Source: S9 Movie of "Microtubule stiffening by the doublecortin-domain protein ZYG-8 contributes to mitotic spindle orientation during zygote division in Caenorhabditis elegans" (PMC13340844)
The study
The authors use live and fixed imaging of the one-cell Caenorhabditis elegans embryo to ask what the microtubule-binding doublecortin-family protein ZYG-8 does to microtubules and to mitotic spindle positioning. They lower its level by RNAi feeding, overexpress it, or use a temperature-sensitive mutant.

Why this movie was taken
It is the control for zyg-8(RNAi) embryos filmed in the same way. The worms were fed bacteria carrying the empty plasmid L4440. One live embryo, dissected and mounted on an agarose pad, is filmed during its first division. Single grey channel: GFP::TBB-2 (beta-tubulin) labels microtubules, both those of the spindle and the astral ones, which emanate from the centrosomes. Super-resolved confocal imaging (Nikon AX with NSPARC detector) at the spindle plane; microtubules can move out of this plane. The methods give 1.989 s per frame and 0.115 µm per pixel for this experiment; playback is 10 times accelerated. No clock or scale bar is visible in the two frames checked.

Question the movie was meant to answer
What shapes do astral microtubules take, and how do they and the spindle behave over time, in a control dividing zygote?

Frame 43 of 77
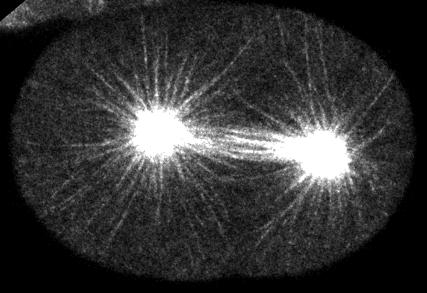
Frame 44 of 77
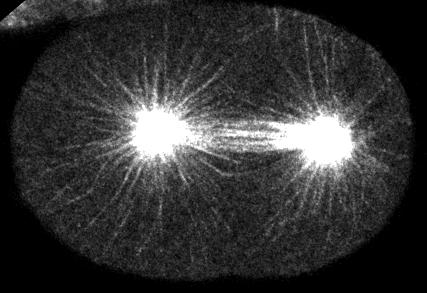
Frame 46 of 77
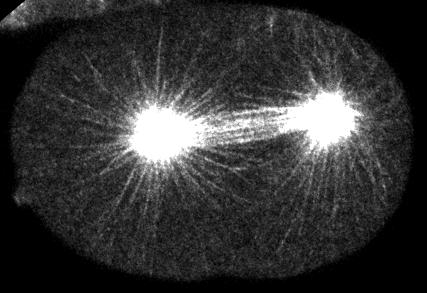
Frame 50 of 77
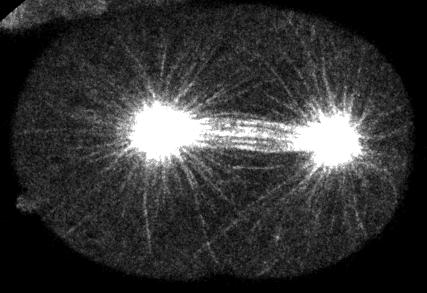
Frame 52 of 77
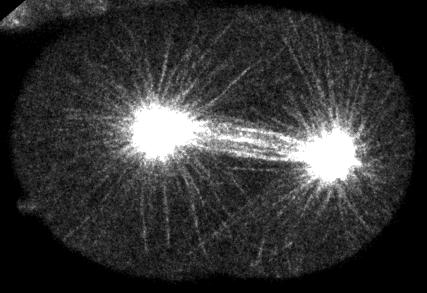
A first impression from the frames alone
Filaments from the two asters meet at an angle beside the spindle and give way to straight segments parallel to it. Seen in frames: below the spindle, a thin arc (43) becomes an angled structure with a bright corner (44-48). One limb comes from each aster, and the posterior limb swings with its pole. By 50-53 a straight segment about 5 µm long, parallel to the spindle, remains. Above the spindle, a peak (59-61) flattens to an arc (66-68) and then a straight segment (72-77). A shorter segment forms below around 66-74. Established: antiparallel crosslinkers such as SPD-1/PRC1 can align overlapping microtubules. Inference: astral filaments may be captured and zipped into lateral bridges outside the main central spindle, which could couple the asters and resist rocking or further separation. Alternatives are one bent filament, successive unrelated filaments crossing the plane, or a free fragment.

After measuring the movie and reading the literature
Fibres from both asters meet beside the spindle
In one event in one dividing worm egg, thin microtubule fibres from the two spindle poles appear to meet beside the main spindle, and the meeting point stays nearly still for about 12 s while one pole swings by 4.6 µm, but the movie cannot show whether they are physically joined.

During anaphase the two asters of the worm zygote grow into each other's territory beside the spindle. The first reader saw fibres from opposite asters meet at an angle there and give way to straight pieces parallel to the spindle, and suggested captured, zipped bridges that resist rocking. The tests that would decide this (fast volumes, polarity, a crosslinker marker, laser cutting) cannot be run on a single-plane tubulin movie.

One of the three events named is well supported: below the spindle, frames 43-53. A limb from each aster meets at a bright corner. The corner is near the sum of the limbs, for example 61 units against 35 and 26 in frame 47, although in 48 and 49 it exceeds the brighter limb by little more than the error. A spot with two such limbs is unusual in 4 of 6 frames (44, 47-49) and not in 45-46. Two overlapping or crossing filaments are therefore likelier than one bent one.

In 7 of 7 frames from 46 to 52 the junction keeps its height within 1 pixel, while the posterior pole swings 4.6 µm. It does slide up to 0.8 µm sideways, and it is not followed before or after. A crossing carried rigidly with the spindle should have moved about 2 µm (inference). The posterior limb is bent in the same sense in 9 of 9 frames, during both directions of pole movement. A brief attachment fits these facts; so does a chance crossing of two flexible fibres. I put crosslinking at about 30-35%.

Two parts of the first report need correction. The straight segment of frames 50-53 is not a new bridge but the posterior limb, still joined to its aster after the anterior limb has vanished. The upper sequence is visible, but its two-limb score passes in only 2 of 15 frames, so identity between frames is not shown.

Look-alike arcs appear by eye in 2 of 4 other movies, but the full sequence in none. My automated count did not discriminate.

The source paper uses this movie as a bending control. In the passages read it reports no inter-aster contact, and it finds unchanged oscillations after SPD-1 depletion. With the pole completing its swing during the event, this argues against a role in resisting rocking, at least through SPD-1. S9 Fig was not available.

Midzone overlap and astral bundling in this embryo are already described. What is left is one live example of an apparent pair beside an intact spindle: a modest new case of a known kind.

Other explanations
1. Accidental crossing of two uncrosslinked filaments in or near one plane (about 40%). For: asters interpenetrate here, a sum-like brightness is expected, the patch is short in 48-49. Against: a crossing carried rigidly with the spindle should move about 2 µm (inference), but the junction height changed by about 0.1 µm; the patch is longer in 46-47. Flexible fibres could still do this.
2. An outer fibre of the central spindle peeling away and returning (about 15%). For: arc in 43, distance falling to about 2 µm by 53-54, constant mid-axis position. Against: sharp corner, tails past it.
3. One bent microtubule (about 5%). For: smooth arcs exist (43, 68), and controls have curved fibres. Against: sharp bend, brightness step, tails.
4. Free fragment (under 5%). Against: the segment joins the posterior aster.
5. Upper event: successive unrelated filaments, or the ingressing furrow pushing fibres inward. Not excluded.

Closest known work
PMC10634869 (nearest; opened in passages): C. elegans zygote anaphase, antiparallel overlap inside the midzone (mean 0.42 µm by tomography) regulated by KLP-19; it also mentions presumed contractile-ring-driven bundling of astral microtubules at the furrow tip when no midzone forms. Same: cell, stage, overlap, astral bundling. Left as new: one live example of a single apparent pair beside an intact spindle.
PMC4557309 (opened in passages): SPD-1 and centralspindlin hold the central spindle, called the only link between half spindles; in spd-1(RNAi) CYK-4 reaches the midbody by a cortical/astral route. No lateral bridges in the passages read.
PMC10911390 (opened in passages): Drosophila asters may interact through crosslinked overlaps; inferred, not seen as single pairs.
PMC6616649, PMC6200392 (search abstracts only): purified PRC1 with KIF4A forms antiparallel bundles and stable overlaps.
PMC4029619 (abstract only): peripheral microtubules in Drosophila cytokinesis.

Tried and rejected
A count of non-radial, spindle-parallel ridges in the flanks: in this movie it peaks around frames 48-50 and 68-71, but is also high in frames 1-3 from bowed spindle fibres; in the other movies its level is set by noise and display contrast, and the outer zone is not an equivalent geometry. Not used as evidence. Path tracing of brightness drifted onto the wrong limb in frame 49 and was replaced by straight strips. Strips and first junction guesses were placed by hand. The two-limb score did not support the upper event (2 of 15 frames). The first script failed on an import.

